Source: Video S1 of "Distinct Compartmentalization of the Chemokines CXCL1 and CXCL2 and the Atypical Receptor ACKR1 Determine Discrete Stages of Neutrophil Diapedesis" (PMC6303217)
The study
The authors use confocal intravital microscopy of the cremaster muscle in living, anaesthetised mice to follow neutrophils at the walls of small veins during inflammation, and use blocking antibodies to test what the chemokines CXCL1 and CXCL2 do there.

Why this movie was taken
It is the control condition (title card: TNF + control mAb), for comparison with chemokine blockade. TNF was injected locally; by the figure legend, the control antibody was given locally 100 min later. Imaging began about 2 h after TNF. The mouse is Lyz2-EGFP-ki;Acta2-RFPcherry-Tg: neutrophils green, pericytes red. Endothelial cell junctions are blue (Alexa Fluor 647 anti-CD31, non-blocking). The vessel is a postcapillary venule (20-45 µm across), reconstructed in 3D as a half vessel. One selected neutrophil is shown enlarged, in luminal views and in cross section, digitally isolated from the other cells with an Imaris isosurface. The sequence covers 7 min; z stacks were taken every 30 or 60 s. Scale not stated for the movie.

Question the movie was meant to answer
How does the selected neutrophil move and change shape relative to the endothelial junctions and pericytes, and do the junctions change?

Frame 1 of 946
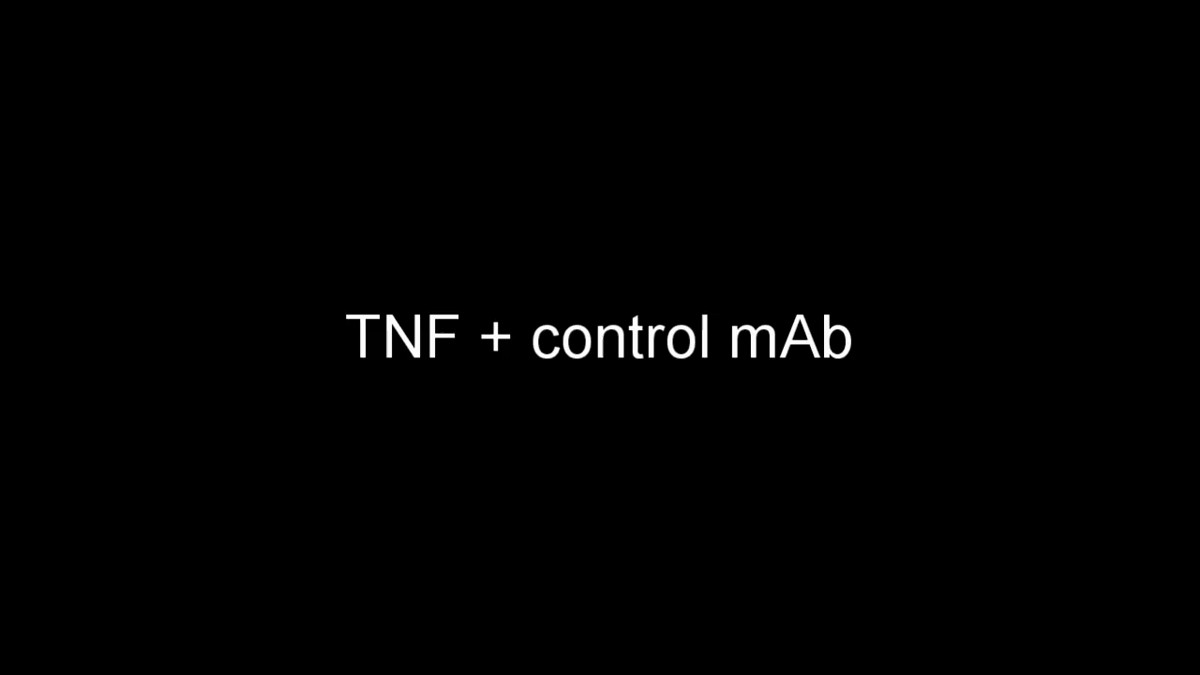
The system is the wall of a postcapillary venule in mouse cremaster muscle, the main site where neutrophils leave the blood. Endothelial cells line the lumen, joined at borders that anti-CD31 outlines; outside them lie a basement membrane, unlabelled here, and a discontinuous sleeve of pericytes, marked by the Acta2 reporter. Neutrophils carry Lyz2-driven EGFP.

In other work, TNF makes venular endothelium display selectins, ICAM-1 and chemokines, so that neutrophils roll, arrest through β2 integrins, flatten and crawl over the luminal surface. Most then squeeze between endothelial cells, opening a junction briefly, crawl along pericytes and exit through gaps between them. CXCL1 and CXCL2 both signal through neutrophil CXCR2, and the study asks whether they guide different steps of this route. The control antibody should leave both chemokines active, so this cell provides the reference for crawling, junction crossing and any junctional opening.

Only the title card, "TNF + control mAb", is on screen, so no cell can be judged yet. From the protocol, the tissue is about 2 h into the TNF response, when the endothelium is probably fully activated and neutrophils are already adherent or emigrating; whether the selected cell begins inside the lumen remains to be seen.

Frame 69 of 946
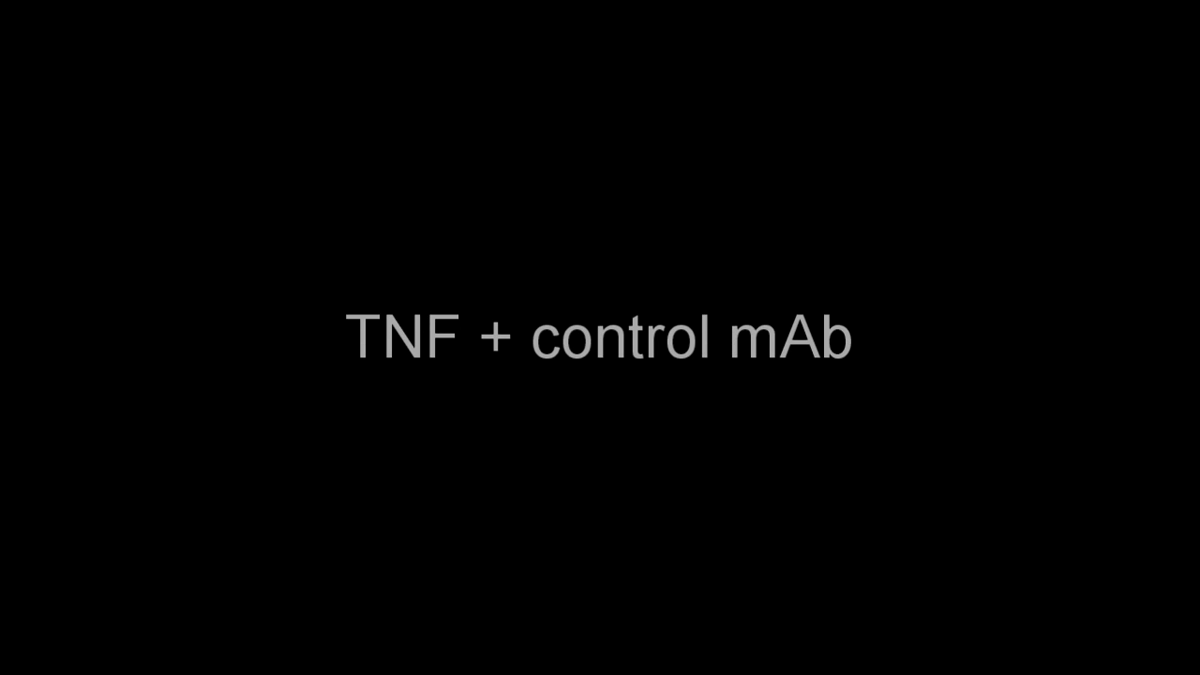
The venule has not appeared yet: only the title card is on screen, now fading out, so neither the neutrophil, the endothelial junctions nor the pericytes can be assessed, and no biological time can be read from this interval. The earlier account of the expected route therefore stands untested.

When the vessel appears, the first thing to establish is which side of the CD31-labelled endothelium the selected neutrophil occupies, because a cell in the lumen, one lodged in a junction and one between endothelium and pericytes would be at different steps of the exit route. Stacks taken 30 or 60 s apart should be able to follow crawling and a crossing that lasts minutes, since neutrophils in other inflamed venules crawl at several micrometres per minute, but they will miss faster protrusions and brief junctional flickers.

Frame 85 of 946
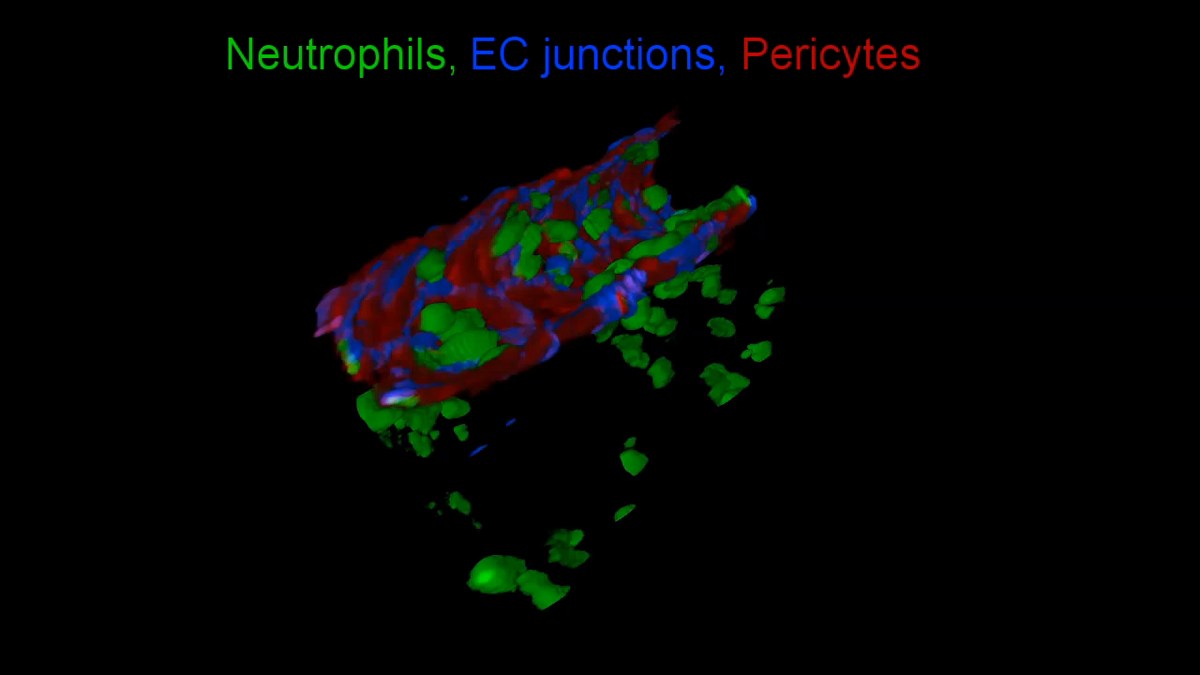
The venule is already in the midst of neutrophil recruitment. Many EGFP-positive neutrophils sit on or in its wall, some rounded, others flattened or elongated, and several are clustered in one pocket near an end of the segment. Others lie well clear of the pericyte sleeve, apparently in the surrounding tissue, so cells have probably been completing the exit route before imaging began. This supports the earlier guess that about 2 h of TNF has fully activated the endothelium, though a single moment cannot show when or where these cells crossed.

Pericytes form a near-continuous wrap behind the CD31-labelled borders. They show through because anti-CD31 marks endothelial borders much more strongly than cell bodies. Clustering may mean that neutrophils share a favoured exit site, but chance or local adhesion could also explain it. The selected cell is not yet singled out, and at this oblique angle luminal and subendothelial neutrophils cannot be told apart reliably.

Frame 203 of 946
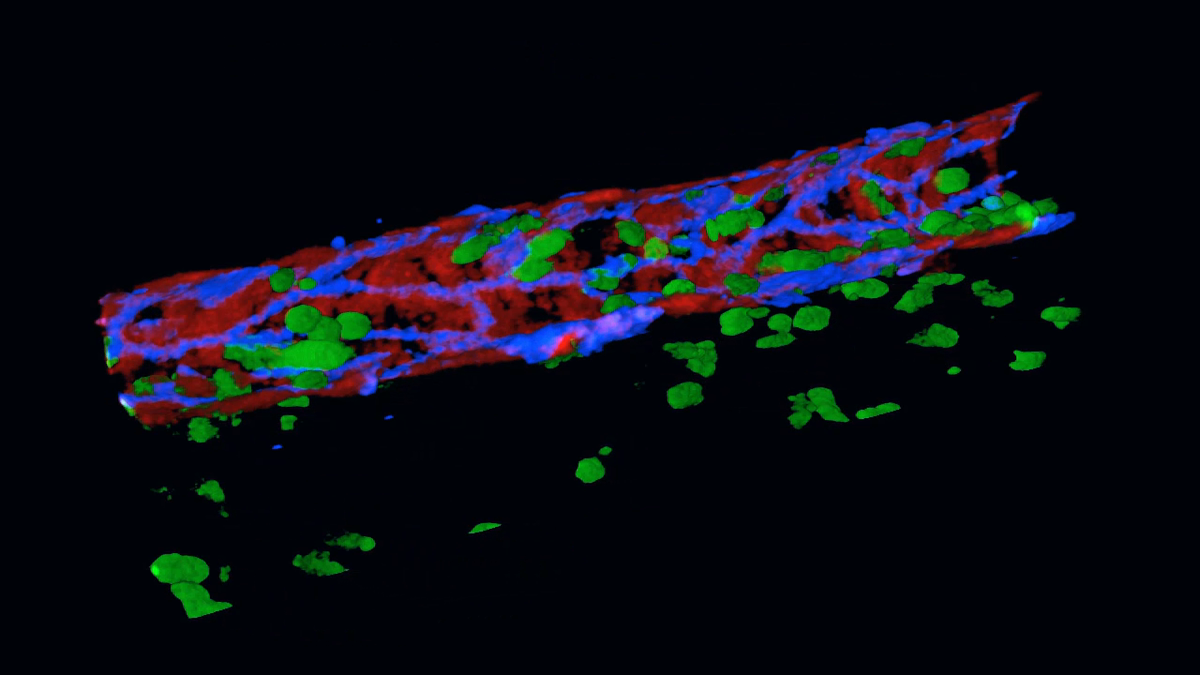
No cell has visibly moved: neutrophils keep their places relative to one another while the half vessel is turned, so this interval gives architecture rather than behaviour. Seen more squarely from the lumen, the endothelium is a mosaic of elongated cells whose CD31-rich borders run mostly along the vessel and join through oblique links, as expected of cells aligned with blood flow. Behind them the pericyte sleeve shows dark gaps, so my earlier "near-continuous wrap" was too strong; some gaps could be the low-expression regions that neutrophils use as exits in other venules, though weak reporter signal would look the same.

Many neutrophils lie on or beside junctions, including the cluster near one end and elongated cells along the cut edge. That fits crawling cells probing borders for a crossing point, but borders are dense enough for chance overlap. Separation of the outlying neutrophils from the wall persists at this angle, strengthening the case that they are extravascular.

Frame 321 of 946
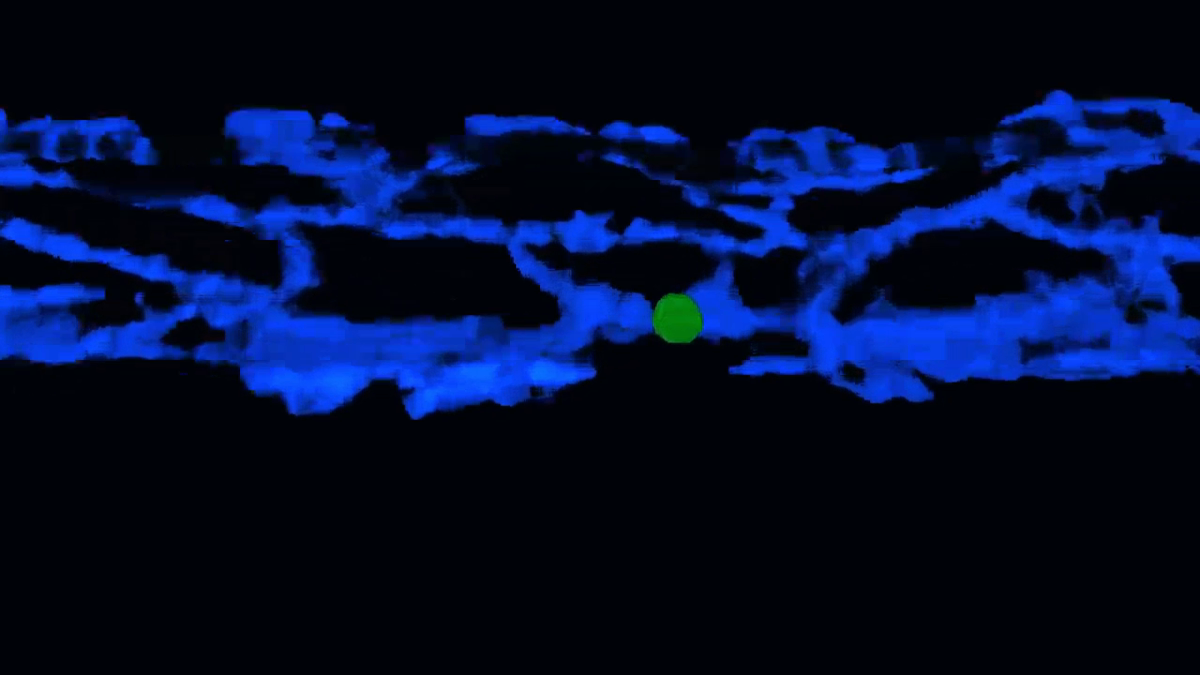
The selected neutrophil is compact and nearly round, and it sits directly on an endothelial border, close to where oblique borders branch off on either side, so probably near points where three endothelial cells meet. In other venules neutrophils often cross at or near such corners, but this position alone does not show that the cell was guided there. It hides the CD31 strand beneath it when viewed from the lumen, which suggests that at least most of its body is still luminal; a cross section is needed to exclude a process already in the junction.

It has no evident leading edge or trailing uropod, which fits an arrested or pausing cell better than one crawling fast, although a process pointing into the wall would be hidden. The CD31 border looks continuous on both sides, with no opening visible around the cell. The other neutrophils and the pericytes have been removed digitally, and the cell keeps its place on the junction, so no migration has been shown yet.

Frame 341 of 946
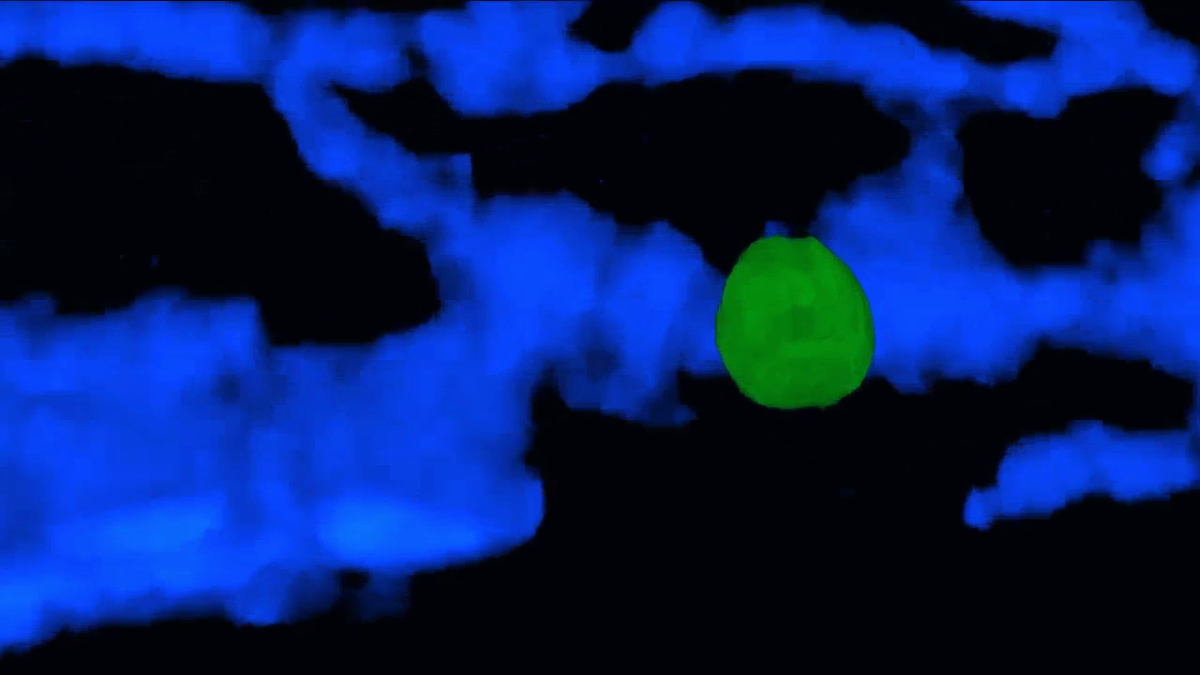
The selected neutrophil stays seated on the same endothelial border while the view closes in, so no crawling or crossing has begun on screen. It remains compact; its slightly egg-shaped outline emerges gradually with the zoom and is not good evidence of polarisation. The rendered surface would also smooth away fine filopodia or thin lamellipodia.

Closer up, the neutrophil spans nearly the full width of the CD31 border, with labelled junction against both flanks and only a trace showing at its upper edge. My earlier reading of a mostly luminal cell was therefore too confident: a cell resting on an intact junction and one plugging a gap of its own size would look alike from this side. Absence of an opening around the cell likewise says nothing about the membrane contact beneath it, where β2 integrins probably anchor it and any breach would start. The neighbouring borders keep their arrangement, so no junctional remodelling is evident.

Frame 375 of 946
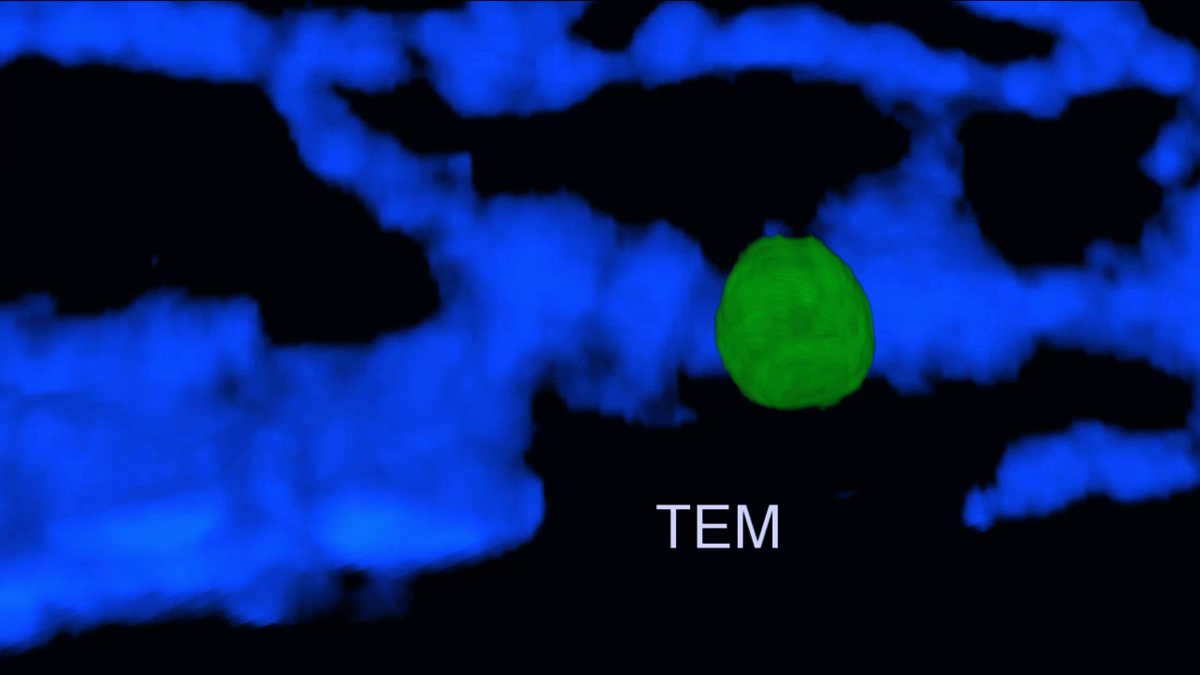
The neutrophil and the endothelial borders do not change: the cell keeps the same outline and seat on the junction, and the CD31 strands beside it hold their shape. The view seems held on a single stack, so this stillness cannot be read as firm arrest.

What is new is the authors' label "TEM", presumably transendothelial migration, which announces the step the cell is about to make or has already begun. In other venules, that step starts when a neutrophil pushes a narrow protrusion between neighbouring endothelial cells, while VE-cadherin contacts loosen locally and CD31 and other junctional molecules engage the leukocyte. If this cell crosses here, its luminal body should shrink as its contents pass through, and a CD31-poor gap may appear beneath it. Neither is visible yet, so the label states the authors' interpretation, not an observed crossing.

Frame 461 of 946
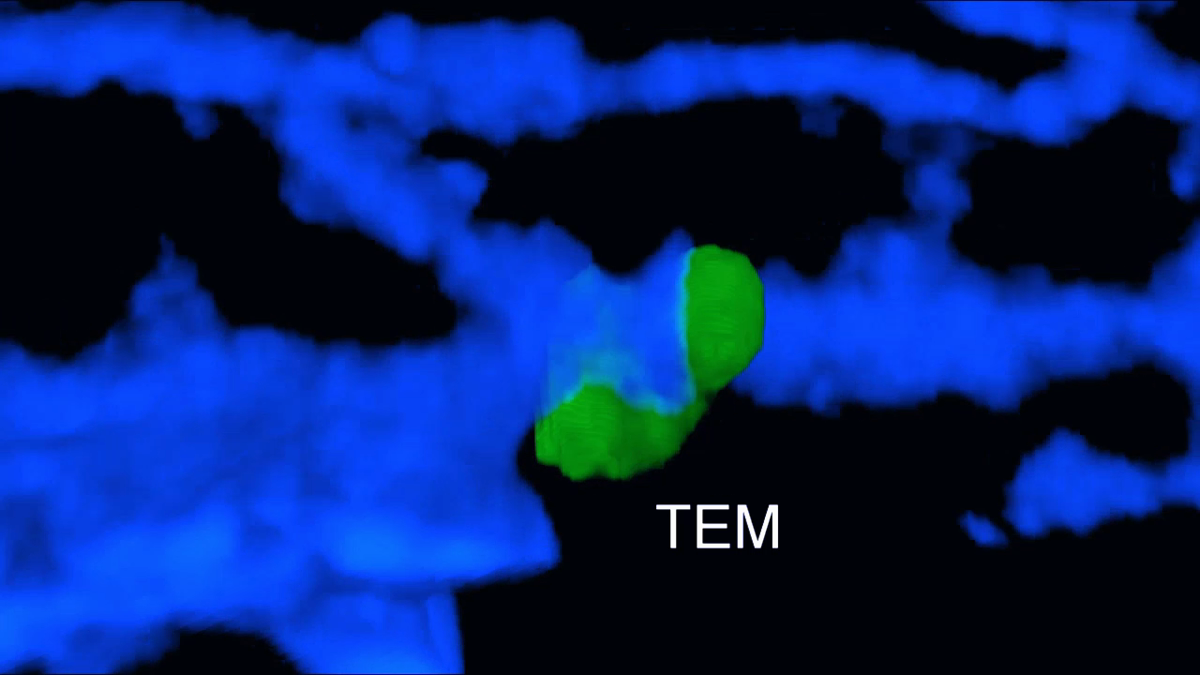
The neutrophil is now crossing the endothelium. For two stacks it only broadened over the border, its outline growing by roughly a third, which fits a cell spreading on the endothelium. It then put out a small process beside the CD31 border, and over later stacks this enlarged along the vessel while the original body narrowed to about half its first width. The middle of the cell now shows only through a veil of CD31 signal, so it probably lies beneath the junction. The lobe beyond it is probably also subendothelial, seen through a weakly labelled endothelial cell body, though a cross section is needed to confirm this. The coupled growth and shrinkage suggest contents passing through a narrow pore, probably driven by actin protrusion ahead and myosin contraction behind.

A small patch of bare neutrophil surface showed within the veil, faded and returned before vanishing, perhaps because the stretched endothelium was locally too thin to register. The neutrophil still fills any pore, and no empty gap is visible. CD31-labelled border lies where part of the body sat earlier, so that stretch either stayed intact underneath or closed within a stack or two. My earlier idea of a gap as wide as the body therefore looks less likely. No reversal is evident.

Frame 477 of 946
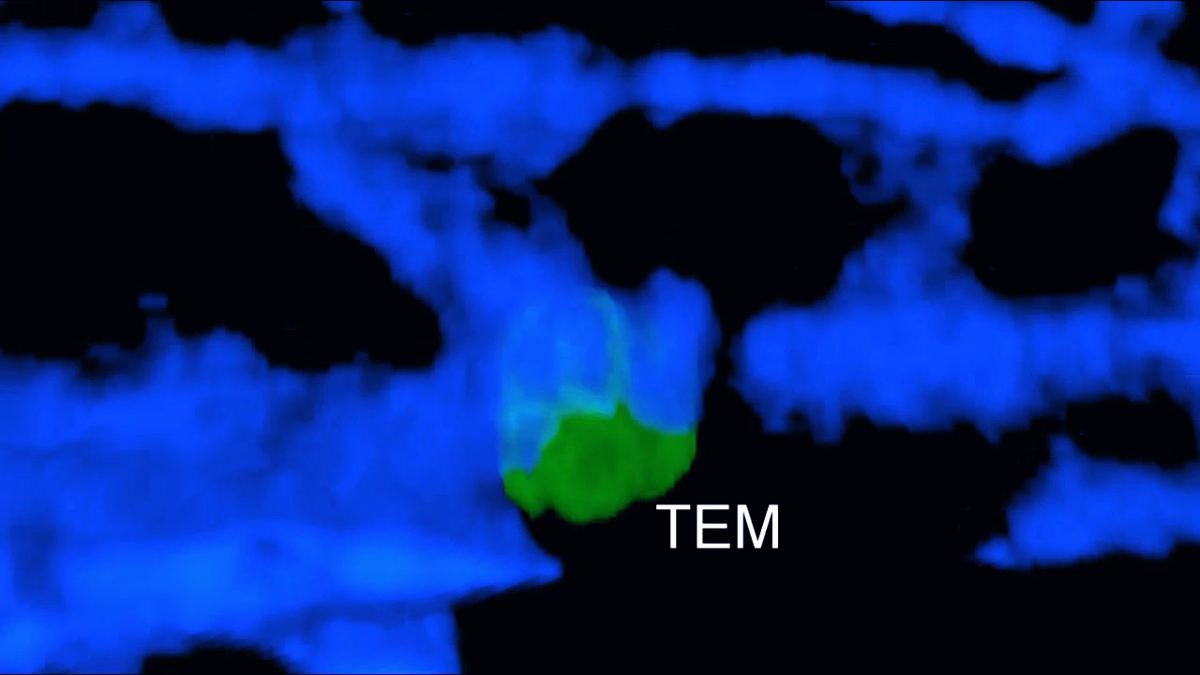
The neutrophil appears to have pulled its tail through the endothelium. After a held stack, a single step (30 or 60 s) takes away the last lobe exposed over the border. The cell is now one compact body, half veiled by CD31 signal and half probably seen through a weakly labelled endothelial cell body. Actomyosin contraction at the rear could drive so quick a finish, though a cross section is still needed to prove the cell is fully subendothelial.

The junction now shows what the tail had been hiding: a narrow break in the CD31 border exactly where that lobe sat, with strands ending on either side. This is probably the crossing pore, caught before it resealed. It is narrower than the departed lobe, so the cell either squeezed through or the border has already begun closing. Local CD31 displacement without a true hole would look similar. Neighbouring borders shift slightly, probably tissue movement, but stay connected, so the disruption appears confined to the crossing site.

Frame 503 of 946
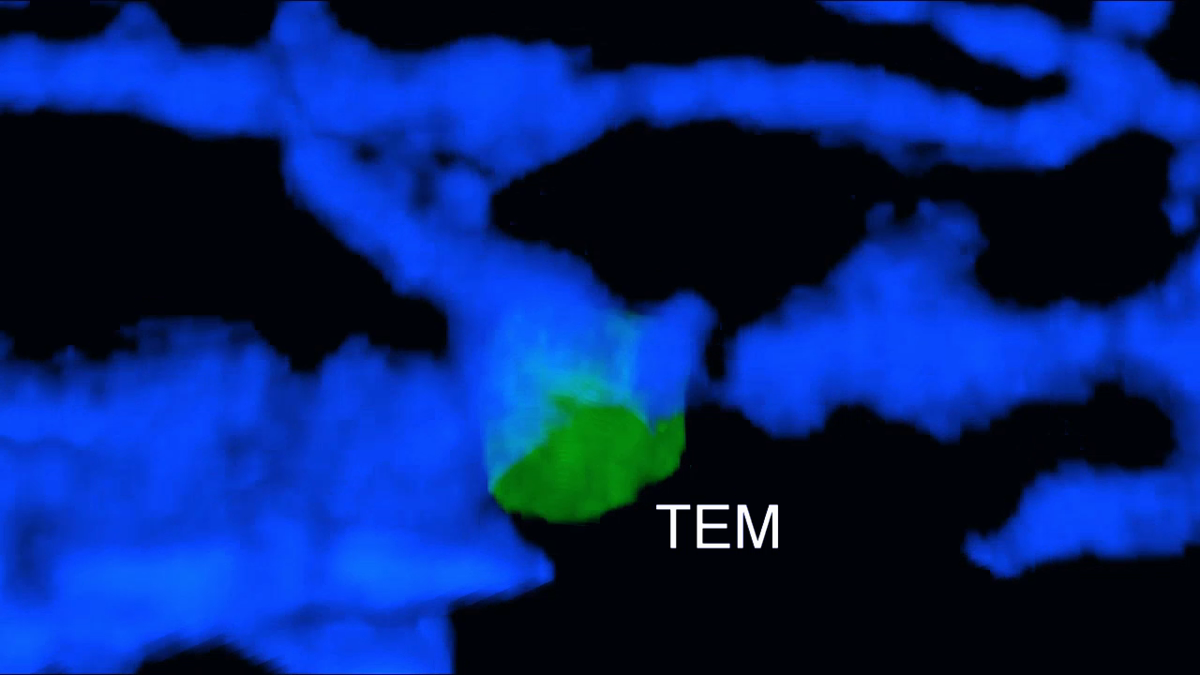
The crossing site may be starting to close behind the neutrophil. After a held stack, one step (30 or 60 s) adds a faint bridge across the lower end of the CD31 break beside the cell, while the rest of the break stays about as wide as before. In other venules, junctions reseal as neighbouring endothelial cells extend thin lamellae over the pore and junctional molecules return; that could be beginning at one edge here, though a slight tilt of the wall could also bring the lower ends together.

The neutrophil has not moved away. It stays compact under the same border, with a smoother outline and no lobe back over the junction, so it is probably pausing or reorganising its front between endothelium and pericytes.

Farther along, an oblique CD31 link between two long borders loses its connection. My earlier statement that neighbouring borders stay connected no longer holds, but this link also dropped out for one stack during the crossing and then returned, so fluctuating weak signal is likelier than a second opening. The same caution applies to the faint bridge.

